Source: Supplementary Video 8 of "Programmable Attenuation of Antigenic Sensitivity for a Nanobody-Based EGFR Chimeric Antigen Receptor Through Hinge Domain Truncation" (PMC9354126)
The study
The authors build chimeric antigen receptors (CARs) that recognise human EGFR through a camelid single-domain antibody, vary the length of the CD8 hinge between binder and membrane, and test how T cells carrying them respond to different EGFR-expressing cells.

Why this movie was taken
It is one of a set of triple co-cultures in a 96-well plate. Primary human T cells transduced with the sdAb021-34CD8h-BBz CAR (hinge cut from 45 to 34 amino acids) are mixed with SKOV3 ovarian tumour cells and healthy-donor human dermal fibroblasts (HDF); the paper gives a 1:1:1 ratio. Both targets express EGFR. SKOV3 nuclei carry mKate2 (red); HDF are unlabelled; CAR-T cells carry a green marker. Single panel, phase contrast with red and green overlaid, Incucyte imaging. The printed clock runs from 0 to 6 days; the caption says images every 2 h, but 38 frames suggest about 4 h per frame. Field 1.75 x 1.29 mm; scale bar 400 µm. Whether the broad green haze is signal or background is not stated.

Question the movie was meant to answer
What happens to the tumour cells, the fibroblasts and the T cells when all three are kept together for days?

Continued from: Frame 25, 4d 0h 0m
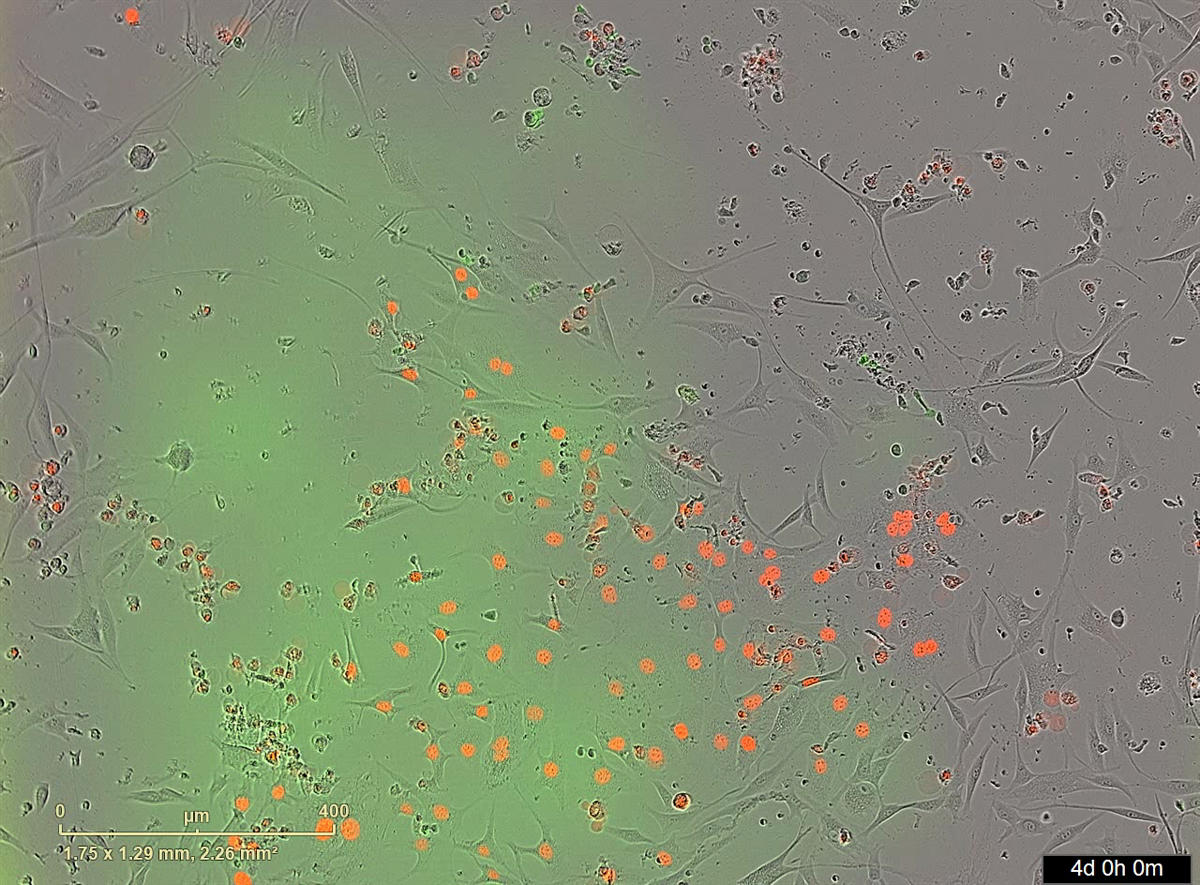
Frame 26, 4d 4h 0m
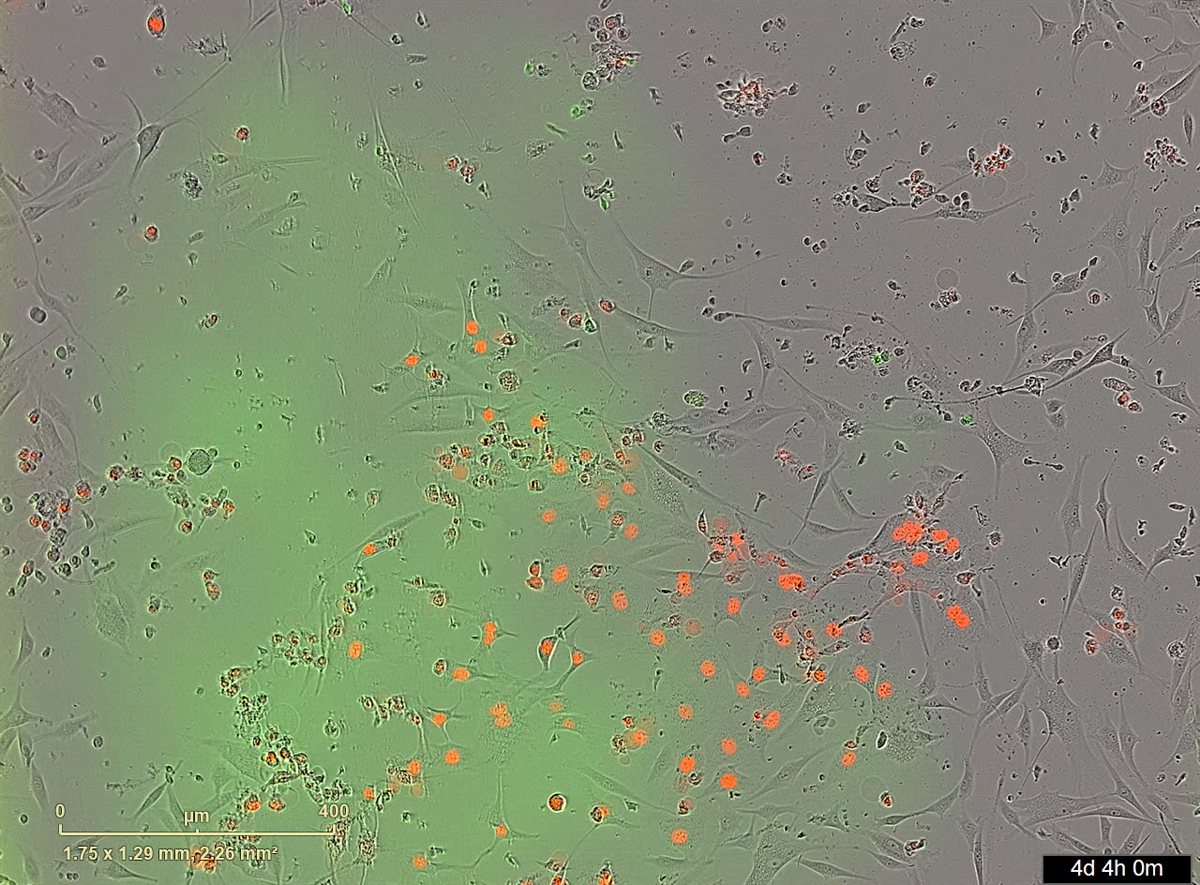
SKOV3 loss quickens this interval, so my "gradual decline" no longer fits. Around the tight nuclear group, the tumour sheet pulls back into narrow strands beaded with condensed, mKate2-bearing bodies, opening bare gaps beside it. Dying cells probably lose their adhesions and leave the survivors drawn out between fewer anchor points. The group itself persists with closely packed nuclei, still compatible with one multinucleate cell.

Elsewhere in the smaller island, intact nuclei thin out on its left side, more condensed bodies crowd its upper border, and several dying cells leave pale mKate2 haloes as their membranes fail. Most intact nuclei at the large island's lower remnant have been replaced by debris, so renewal is probably no longer compensating.

Nearby fibroblasts stay elongated and reach alongside the dying cells, supporting selective loss. The granular sphere has lost its fine processes, which makes death more likely. Marker-positive bodies remain few, one previously elongated body apparently now round. Small, mobile, probably T-cell bodies clear of debris climb by about a quarter, to about 160, so killing quickens as their number rises.

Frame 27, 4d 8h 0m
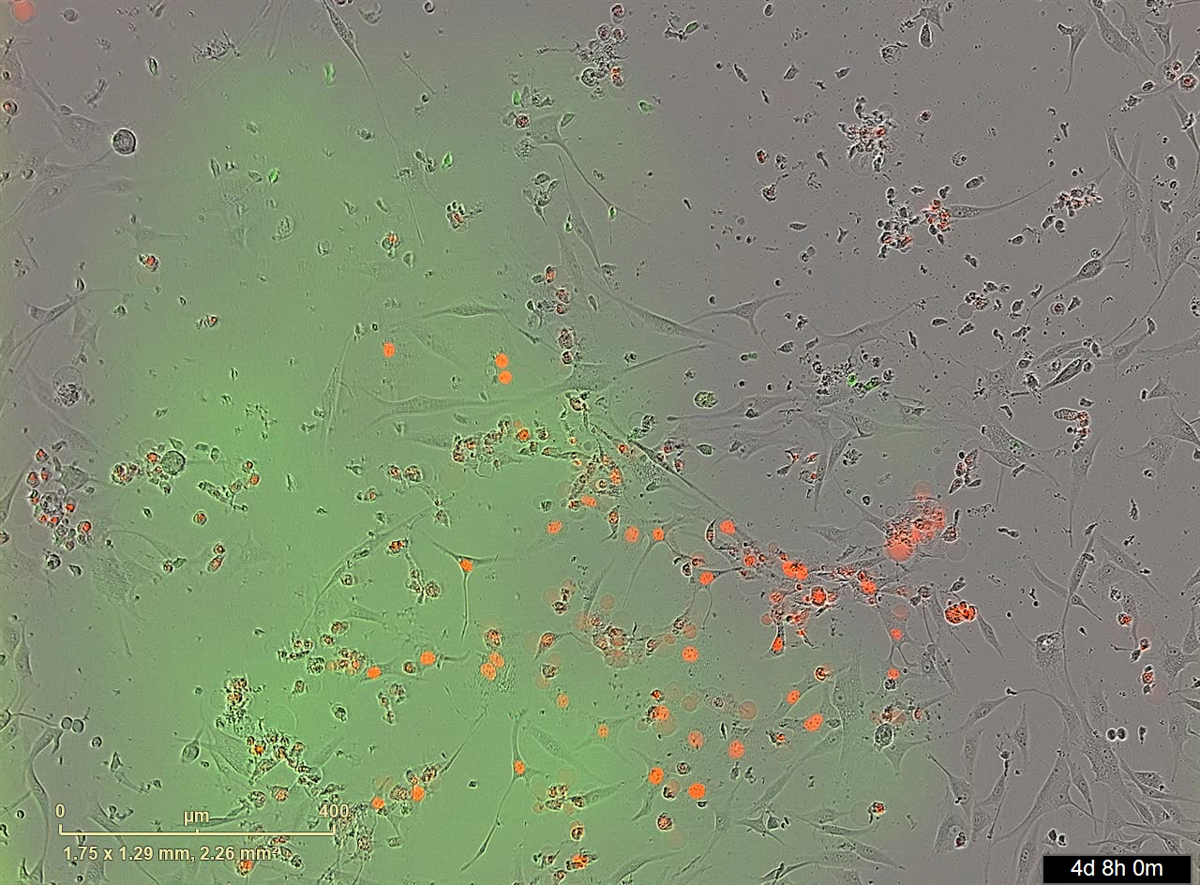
SKOV3 death accelerates again and now takes the tight nuclear group: within 4 h its distinct nuclei give way to a single mass of mKate2-filled bubbles and fragments. Such joint collapse fits one multinucleate cell losing its membrane all at once, though closely packed neighbours dying together could look the same. A nuclear pair just below it has condensed into a blebbed clump.

In the smaller island's middle, several spread cells are replaced by a cluster of condensed bodies ringed by pale mKate2 haloes, so membrane failure is widespread. Some survivors with intact nuclei are now narrow with long, thin processes, probably left hanging on a few adhesions as their neighbours detach. I see no clear division to offset this loss.

Fibroblasts around the dying cells remain elongated, but a branched one at the upper left appears to have become a rounded sphere. A sphere in almost the same place at 4d 0h was followed by a branched cell, so rounding here may be reversible rather than fatal. Marker-positive bodies stay sparse, but probable T cells without resolvable marker stay about four times as numerous as on day 2, so serial CAR-T killing remains the likely cause.

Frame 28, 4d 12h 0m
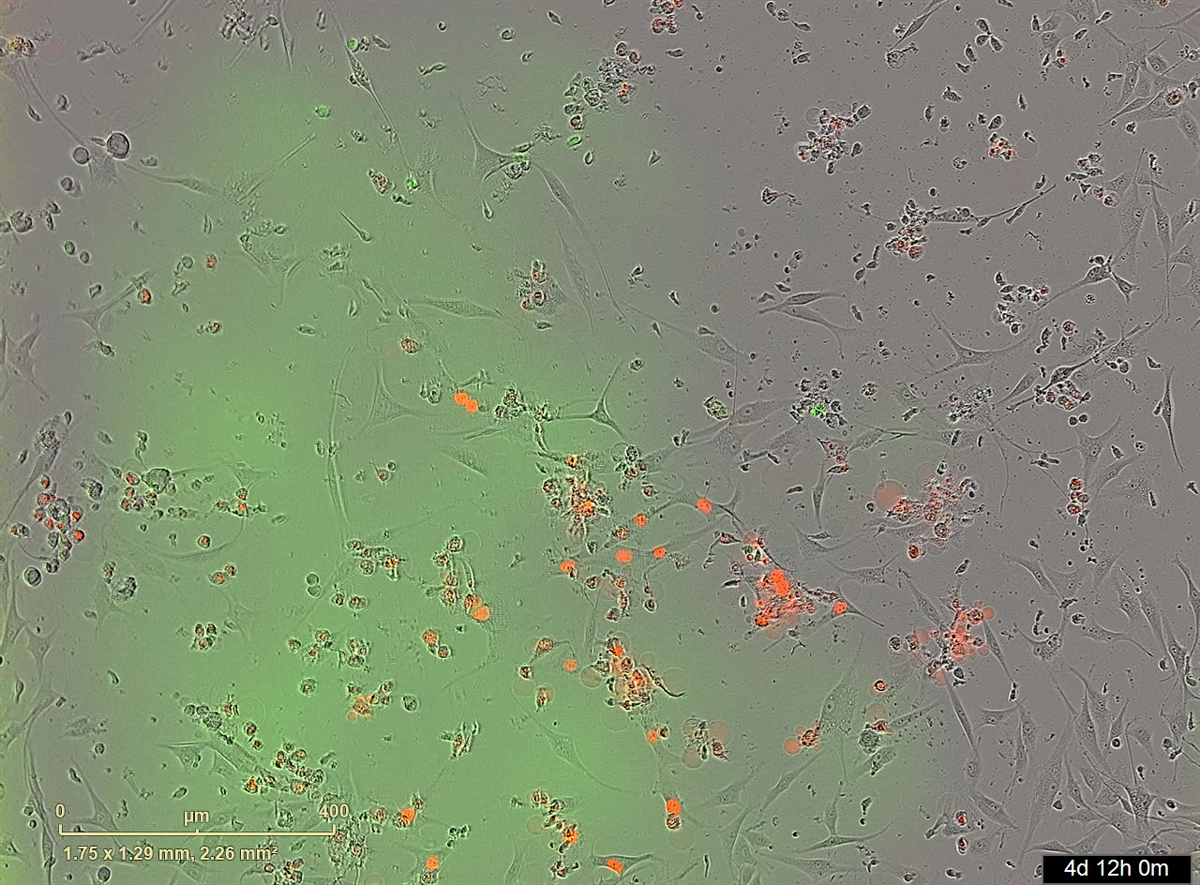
SKOV3 are collapsing fastest yet. In 4 h the smaller island's lower half loses most of its broad cells, leaving bare surface and clumps of condensed bodies ringed by pale mKate2 bubbles. The beaded strand also draws up into a compact, leaking mass, probably because its dying cells released their anchors while staying stuck together. Only a few intact nuclei remain, mainly in narrow cells around it. Near-synchronous loss fits more T cells acting on a shrinking target pool: small, mobile bodies clear of debris have risen to about 210, about five times the day-2 level. Shared cytokines may add to it.

The mass that replaced the tight nuclear group is dimming and fragmenting around one enlarged bubble, as expected when a ruptured cell loses its protein. Higher up, an isolated SKOV3 nucleus has condensed, while a close pair stays intact.

A broad, granular fibroblast remains flat with a clear nucleus directly against a bursting SKOV3, arguing against generalised toxicity. Sparing is incomplete: the upper-left unlabelled sphere persists undivided, and more rounded unlabelled bodies appear along the left edge, perhaps dying fibroblasts or, for the smaller ones, enlarged T cells.

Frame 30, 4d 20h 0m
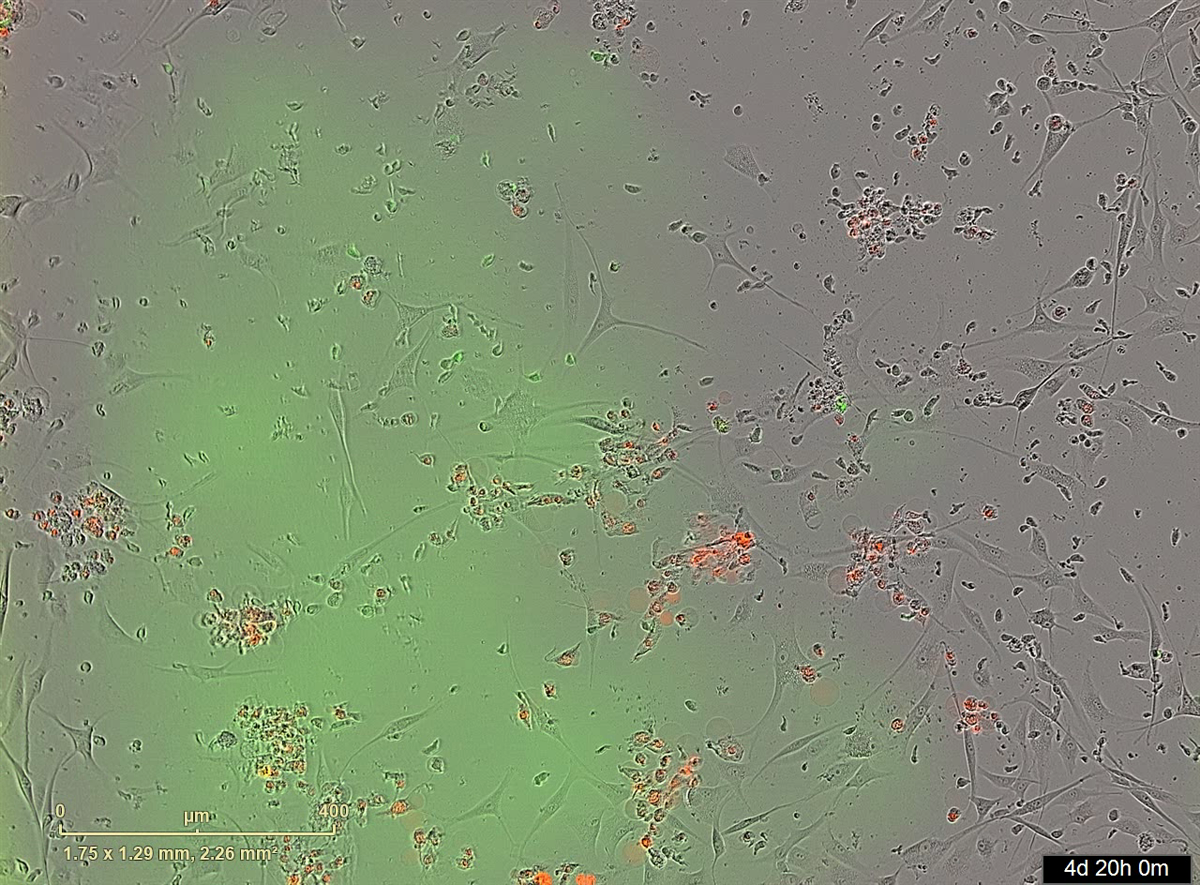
SKOV3 are nearly eliminated from this field. After 4 h a handful of nuclei still look intact in the middle of the former smaller island; by 8 h these too are condensed bodies or streaked debris, and the only obvious bright, compact nuclei lie at the lower edge, their state unclear. The close pair that had stayed intact is lost within the first 4 h. The compact leaking mass first inflates rounded, mKate2-filled bubbles, then flattens into ragged, dimmer material, consistent with membrane rupture and protein loss.

Scattered remnants gather into denser clumps, especially on the left. T cells clustering on antigen-bearing remains are a likely cause, because similar clumps form in the sister well with the full-length hinge, where almost no fibroblasts are left to tow debris. Fibroblast traction may still add to it here. Outside the clumps, small, often elongated bodies have risen to about 260, so T cells are probably still expanding although few show marker.

Fibroblasts stay spread and elongated across the field, one beside a bursting SKOV3 remnant, so relative sparing now coincides with near-complete tumour loss. The upper-left unlabelled sphere persists at 4 h and is gone by 8 h; whether it respread, divided or detached is unclear.

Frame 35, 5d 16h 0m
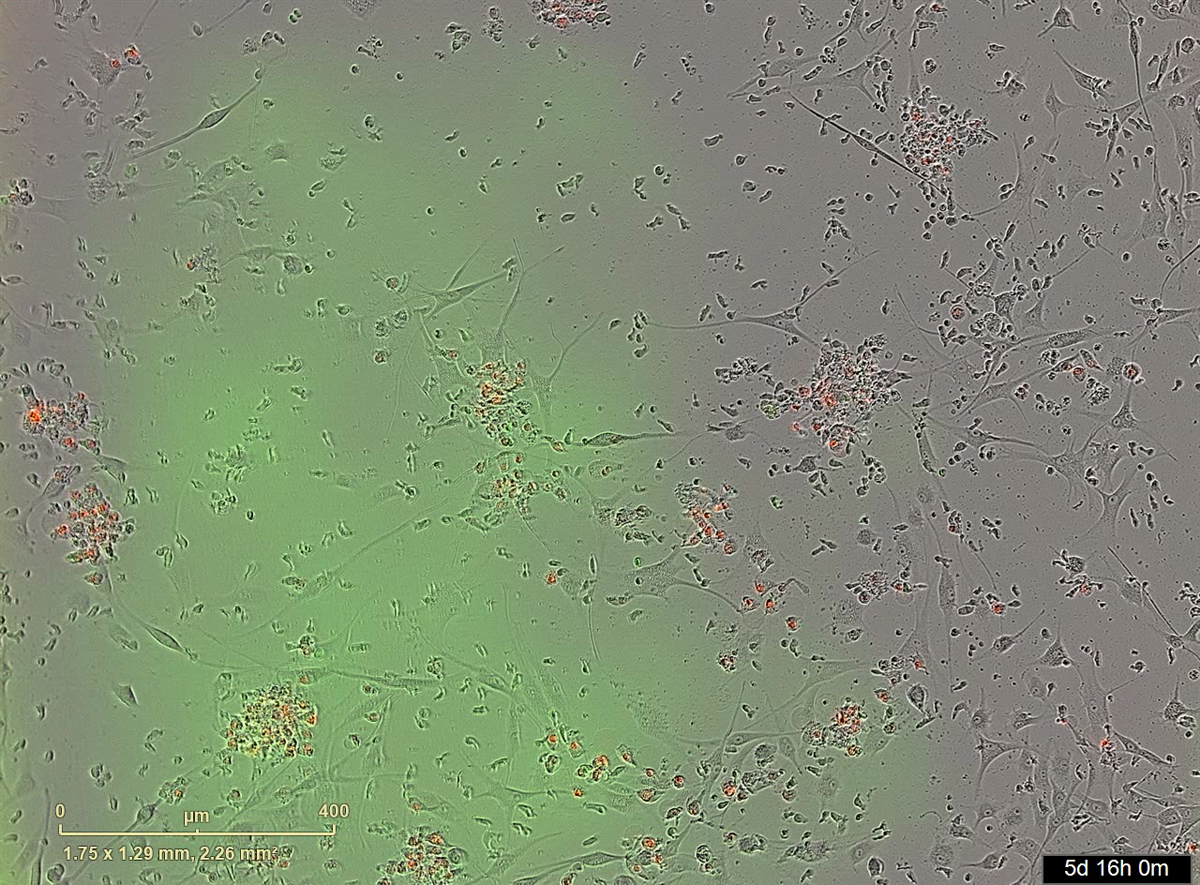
The culture has moved from killing to clearing up. I no longer see a convincing spread SKOV3 with an intact nucleus, and the last bright mKate2 bodies at the lower edge have gone by about 5d 12h, with no visible regrowth. The pale haloes have largely disappeared and the compact leaking mass breaks into small, dimmer fragments, so ruptured cells have probably lost most of their soluble protein.

The remnants gather into rounded clumps instead of disappearing. One shifts about 100 µm and merges with a neighbouring debris cluster by 5d 12h. Small cells crowd the clumps and fibroblast processes run into several, so T-cell clustering and fibroblast traction could both pull them together.

Small, mostly elongated, polarised cells now dot bare surface and almost all change position between frames. Outside the clumps they rise from about 260 to about 390 in 20 h, so this is strong evidence for motile, expanding T cells, although few carry resolvable marker.

Many fibroblasts survive, so selectivity holds. Several on the right, however, are now shorter and angular beside such bodies, possibly stress or late attack on a weaker target.

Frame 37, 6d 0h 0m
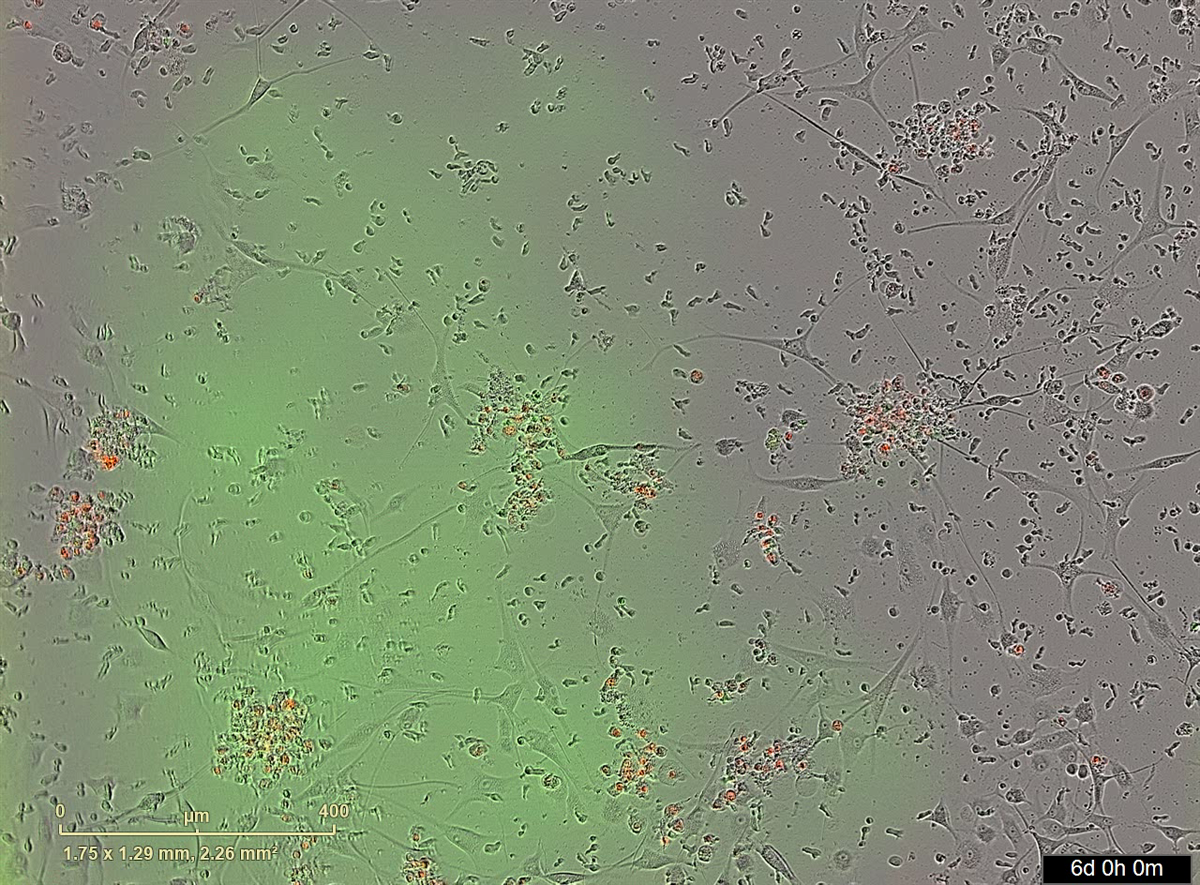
The culture ends with tumour cells cleared and fibroblasts still present; I see no convincing spread SKOV3 and no regrowth of mKate2 nuclei. In the sister well with untransduced T cells, mKate2 nuclei instead fill much of the field by now, so this clearance needs the CAR. It is still mostly gathering rather than removal: scattered mKate2 bodies near the lower edge collect into one clump, mainly in the first 4 h, while a larger neighbouring clump shifts about 100 µm and changes shape. T cells crowd the clumps and fibroblast processes touch several, so either could move them.

Small, polarised cells without resolvable marker keep changing position and become about 40% more numerous within these 8 h, reaching about 550 outside the clumps. Continued T-cell expansion is the likeliest cause, with release from clumps possibly adding some.

Some fibroblasts on the right are still long and branched, so the stress I suggested is not a uniform collapse. In mid-field, however, a broad, branched one is gone within 4 h, by migration or detachment, and granular, rounded unlabelled cells persist lower right. The fibroblasts also remain scattered, whereas with untransduced T cells they have packed into dense, parallel bands. Sparing is therefore relative: they outlast the tumour but do not thrive. EGFR density may explain the difference between the two targets, but nothing here reports it.

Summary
CAR-T cells kill cells whose EGFR engages enough receptors; the shortened hinge probably raises the density needed. For the first day SKOV3 mainly spread and divided, with scattered death, while fibroblasts elongated and migrated. Killing was local but began early: by 1d 4h-1d 12h marker-positive cells lay against SKOV3 that burst within hours. Division kept replacing losses, and up to 2d mKate2 nuclei were as numerous as with untransduced T cells (about 84 against 82). They then fell behind (about 92 against 164 at 3d). Death entered the packed islands at 3d 12h, spread from many foci, and by 4d 4h had broken the sheet into gaps, survivors and leaking remnants. By 4d 20h few or no intact SKOV3 remained, and none regrew by 6d.

Small, mobile, increasingly elongated cells rose from about 40 outside the debris at 2d 16h to about 65 at 3d, 210 at 4d 12h and 550 at 6d, close to one doubling a day. These are very probably expanding T cells, although few carry resolvable marker. Fibroblasts persisted, but scattered.

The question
The movie largely answers this. SKOV3 expand, collapse (3d 12h to 4d 20h) and are absent as spread cells at 6d. Loss needs the CAR: in the untransduced well, mKate2 nuclei grow about tenfold, to more than 550. T cells expand here; with untransduced T cells the small bodies stay round and do not rise after day 2, though the growing tumour hides some. Many fibroblasts stay spread, some beside bursting SKOV3 (4d 12h), so killing is strongly selective. Sparing is relative, because fibroblasts in the untransduced well form dense bands by 6d, whereas here they stay scattered and some round up or vanish.

The sister hinge wells suggest a graded trade-off. With the 45-residue hinge, SKOV3 are almost gone by 3d 12h, but so are nearly all fibroblasts by 6d. With 22 residues, SKOV3 peak near 3d and a few mKate2-bearing bodies remain at 6d among many fibroblasts. The 34-residue CAR lies between. Each is one field with its own seeding. Spacer length also tunes an EGFR CAR to antigen density elsewhere (PMC6925027), but nothing here measures EGFR.

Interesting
1. Packed islands held for three days, then largely collapsed within about 32 h, as T-cell-like bodies roughly doubled to tripled. A rising number of killers is the leading explanation; sublethal hits or cytokines may add. I am confident of the timing, less of the cause. Vary T-cell dose, track brightly labelled T cells, and block IFN-gamma and TNF.

2. Many dying SKOV3 inflate mKate2-filled bubbles that later fade. This indicates membrane rupture, by gasdermin-mediated pyroptosis, which CAR-T cells can trigger in leukaemia (PMC7794676), or by secondary necrosis. I am fairly sure of rupture, unsure of the route. Image a caspase reporter with a membrane-impermeant dye, and compare gasdermin E-knockout SKOV3.

3. Late remnants gather into clumps roughly 100-150 µm wide, crowded with small unlabelled cells. Similar clumps form in the 45-residue well after nearly all fibroblasts have gone, so T-cell clustering probably suffices and fibroblast traction at most helps. Omit fibroblasts from this well, block LFA-1, and stain clumps for CD3 and Ki-67.

